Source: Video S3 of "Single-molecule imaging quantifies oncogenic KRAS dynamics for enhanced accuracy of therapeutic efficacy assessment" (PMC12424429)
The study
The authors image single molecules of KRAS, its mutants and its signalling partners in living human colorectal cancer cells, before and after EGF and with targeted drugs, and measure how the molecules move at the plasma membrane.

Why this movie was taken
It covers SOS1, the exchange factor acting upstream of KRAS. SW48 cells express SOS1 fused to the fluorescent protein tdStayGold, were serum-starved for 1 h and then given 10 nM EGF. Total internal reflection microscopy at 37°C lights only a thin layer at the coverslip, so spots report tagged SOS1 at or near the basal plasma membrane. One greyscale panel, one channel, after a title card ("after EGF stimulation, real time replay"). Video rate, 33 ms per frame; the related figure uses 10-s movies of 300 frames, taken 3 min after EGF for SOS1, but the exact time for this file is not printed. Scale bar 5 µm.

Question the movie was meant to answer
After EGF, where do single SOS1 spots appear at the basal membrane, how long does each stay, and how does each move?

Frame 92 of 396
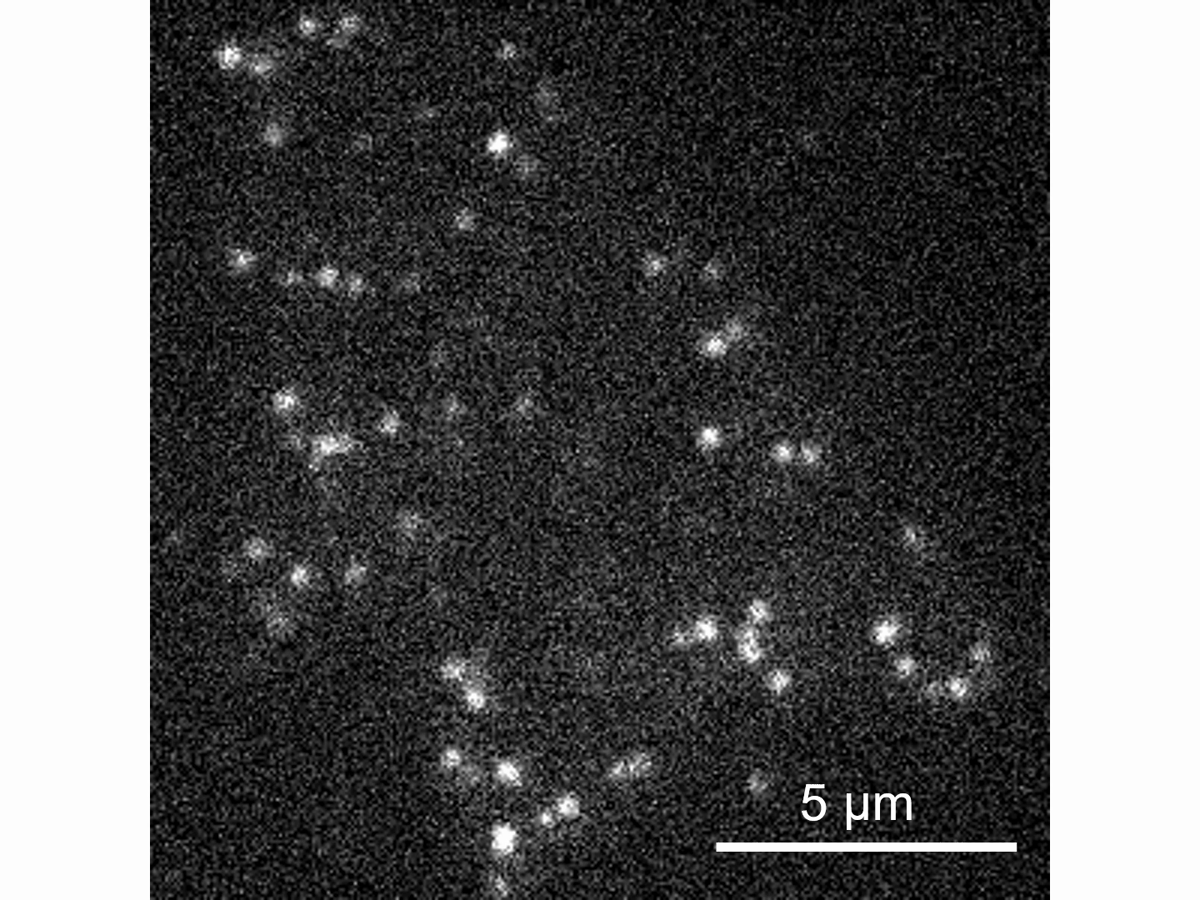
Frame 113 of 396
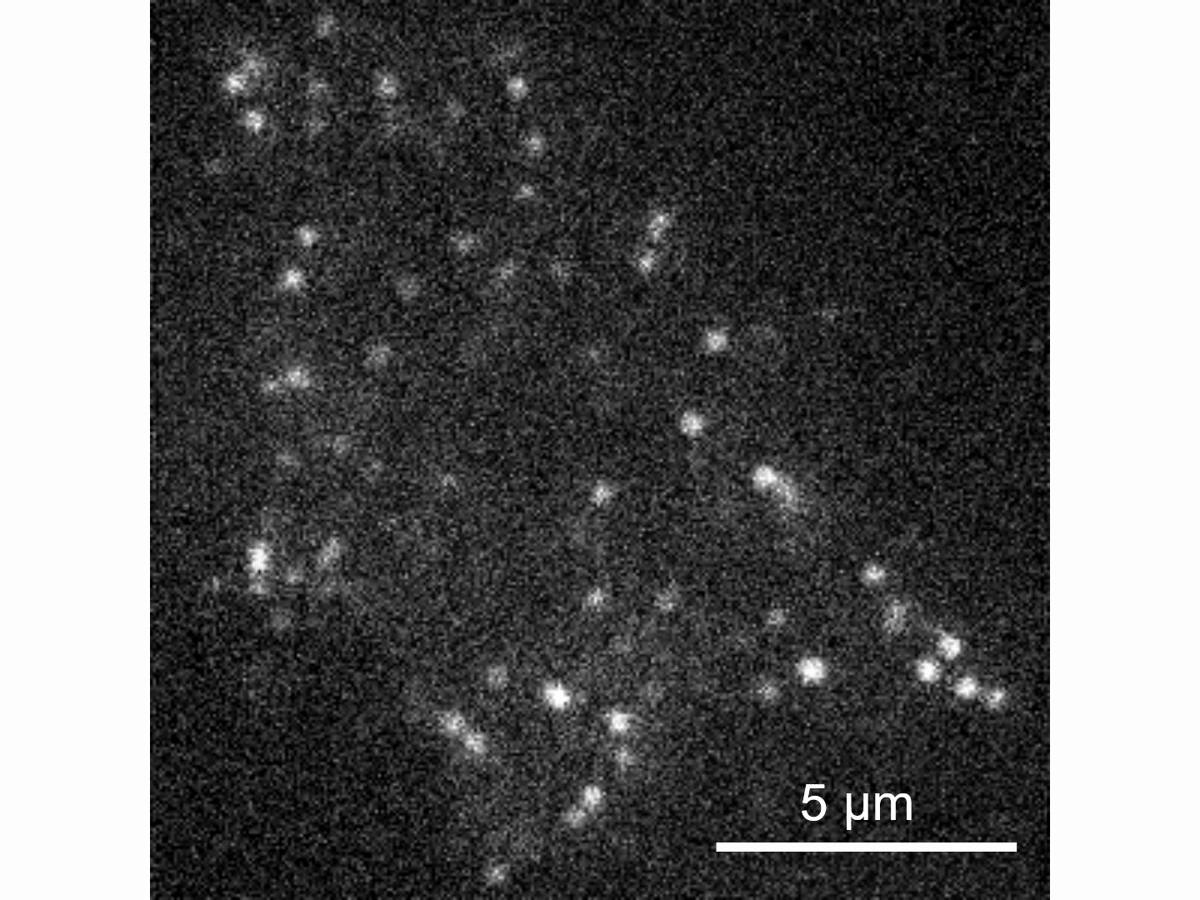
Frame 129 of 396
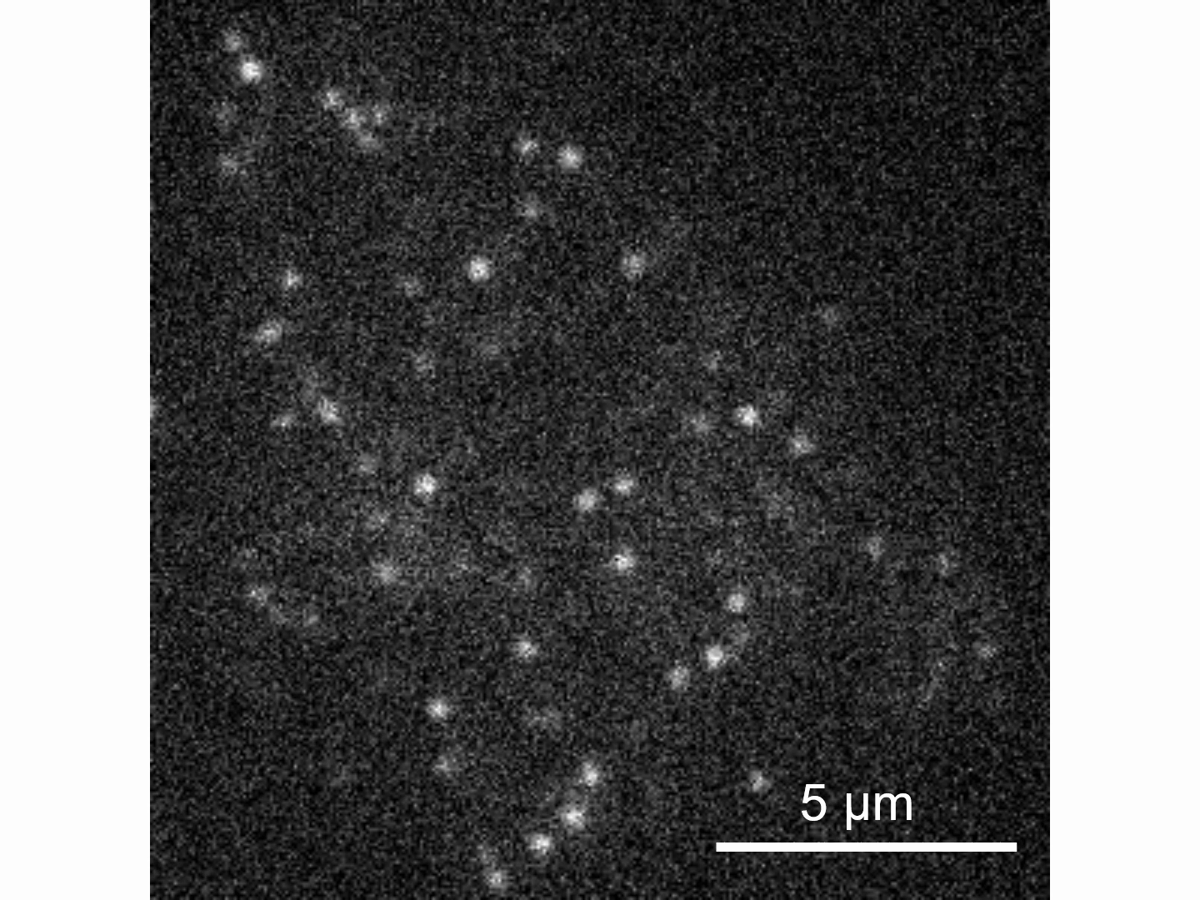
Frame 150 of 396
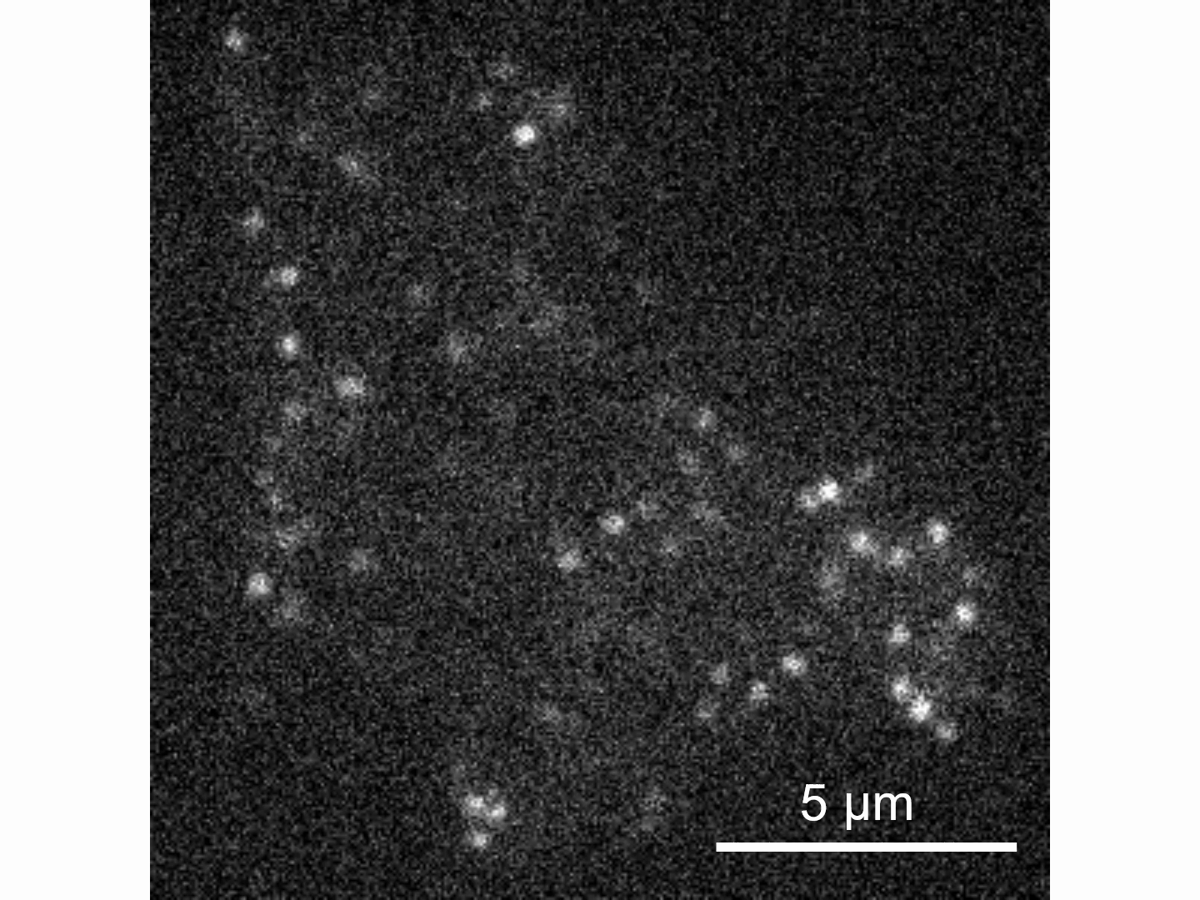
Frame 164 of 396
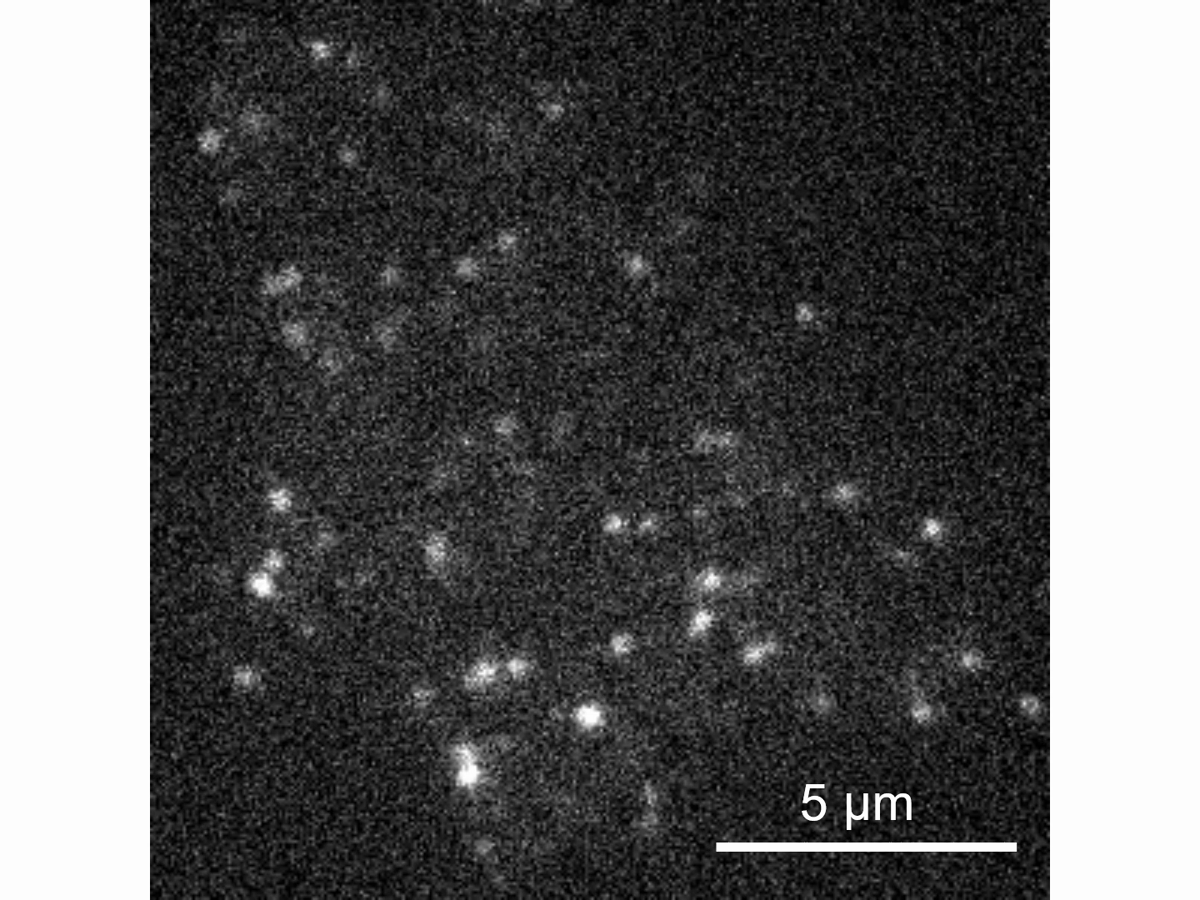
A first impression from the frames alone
SOS1 returns to vacated sites about twice as often as expected. The summary gives 0.18 against 0.10 new stays per second within 0.15 µm shortly after a long stay ends, and a clear off-on example of equal brightness. Inference: docks outlive their SOS1, so one active receptor complex may load several SOS1 molecules in turn, or an unbound SOS1 rebinds before escaping. Blinking and broken tracks would give the same excess.

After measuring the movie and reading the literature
SOS1 favours certain spots, cause untested
In one cell after EGF, new SOS1 stays began about twice as often at a just-vacated spot as on membrane half a micron away, but most of this was a lasting preference for that spot and only a weak part followed the departure, and BRAF and mutant KRAS showed similar effects, so a special SOS1 dock is not shown.

First, what is missing: the claim that SOS1 reloads at a receptor dock needs a blinking control with fixed tdStayGold, a pre-EGF movie, more than one SOS1 cell, and EGFR or GRB2 in a second colour. None was available. The specificity test that could be run, BRAF and a KRAS mutant with the same tag, came out against it.

SOS1 is brought from the cytosol to activated receptors, so it matters whether a place that has lost one SOS1 soon takes up another. In this one cell, 67 of 651 stays were followed, after 0.17-2 s of continuous darkness, by a new stay within 0.15 um. The rate was 1.99 times (interval 1.56-2.63) that on membrane 0.4-0.8 um away. The reader's twofold is therefore real against neighbouring membrane. Missed detections dominate gaps of one to four frames under a hard threshold, with closely matched brightness; from five frames matching is largely lost, yet the excess persists.

Most of it does not depend on a departure. Against the same site more than 2.5 s away, the strict ratio is 1.23 (0.95-1.66). A larger, looser sample, 245 of 1,043 stays, shows a small but significant effect, 1.34 (1.16-1.55), clearest at 0.17-0.47 s (1.55). BRAF shows the same or more (1.79, 128 of 717) and the KRAS mutant 1.28 (158 of 789). Synthetic returns added after 102 stays were readily detected.

The larger part is lasting preference: 203 pairs of SOS1 stays more than 2.5 s apart shared a site, 1.53 times a displaced null and 1.40 times one matched for diffuse background, and also away from the cell edge. The KRAS mutant gives 1.50 and BRAF 1.28, the last not significant.

Two results cut against this reading. A hazard measure found lasting preference in SOS1 only, and all-pairs ratios fall with lag, 2.81 to 1.64. Specificity is therefore unresolved rather than disproved.

The showcased event, one of one inspected, does go off and on at similar brightness, but the second long stay sits 100-150 nm aside, so it is not a return to one fixed point.

The paper's SOS1 figures (5, 6, S2, S6) plot recruitment, trapping, diffusion and two-colour distance, not successive visits. The nearest opened work, PMC4841779, already argues for rebinding at clustered EGFR phosphosites. What is new is only a count for SOS1 in one cell.

Verdict: a real spatial preference and a weak, non-specific short-term return. The cause, whether docks, membrane shape or dye behaviour, is untested.

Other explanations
1) Blinking or broken tracks as the whole cause (about 12%). For: sub-threshold signal and matched brightness at 1-4-frame gaps; a short-gap excess shared by three proteins with the same tag. Against: SOS1 brightness matching is largely lost from 5 frames, and blinking does not predict excess pairs 2.5 s and more apart. Blinking could supply part of the 0.17-0.47 s excess. The needed control, fixed tdStayGold, cannot be run here.
2) Long-lived SOS1 docks (EGFR-GRB2 clusters, coated pits) that outlast single SOS1 molecules (about 20%). For: persistence over seconds after background matching, small scale, unmatched brightness. Against: similar in lipid-anchored mutant KRAS; no second colour; no pre-EGF control.
3) The same SOS1 rebinding before escape, or a departure-linked memory, as main cause (about 8%). For: 1.55 [1.25-1.90] over the same site at 0.17-0.47 s. Against: small, unmatched brightness, and larger in BRAF at the same gaps (2.41 [1.71-3.07]). Rebinding faster than 33 ms is invisible.
4) Chance or cell edge: rejected by displacement nulls and interior counts. Membrane height: only a small part removed by background matching (1.53 to 1.40), but background is an imperfect height proxy.

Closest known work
Nearest opened: PMC4841779. SH2 modules in EGF-treated A431 cells by live single-molecule imaging; argues that repeated rebinding at clustered phosphosites prolongs membrane dwell, citing Oh et al. 2012 (not opened). Same: renewed binding near activated EGFR. Differs: SH2 modules rather than SOS1, and inferred from rates and clustering in the passages read. Left as new: only the count of SOS1 returns to dark sites against same-site and nearby-membrane baselines, in one cell.
PMC9181613 (opened): reconstituted EGFR-tail:Grb2 condensate regulating Ras activation by SOS; notes Grb2 unbinding and rebinding. Differs: supported bilayer.
PMC4648588 (opened): phosphorylated EGFR aggregates in clathrin-coated pits, a candidate lasting site. Differs: no SOS1.
PMC13102277 (abstract only): DNA-PAINT of EGFR-Grb2 assemblies.
Searches showed no SOS1 dark-site return analysis.

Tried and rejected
Single hard threshold: spurious 9- to 24-fold short-gap excess. All-pairs counting without continuous darkness overstates returns. The first same-site null included the old stay at long gaps; fixed by censoring. Scale-bar label detected as a molecule, masked. Claim of SOS1-only lasting sites: dropped after late pairs were also in excess in BRAF and the KRAS mutant. Claim of no memory after departure: weakened, because the larger sample shows a small one. Membrane height as the full cause: background matching removed little. In BRAF, brightness matching at 5-30 frames was closer than its null (0.13-0.17 against 0.27), which favours blinking or flicker there; the label and long flickering spots may contribute. A check returned nothing and was rerun as; checks stopped on errors.
Could not be run: fixed tdStayGold blinking control, pre-EGF SOS1, more SOS1 cells, membrane-height marker, EGFR/GRB2 second colour.

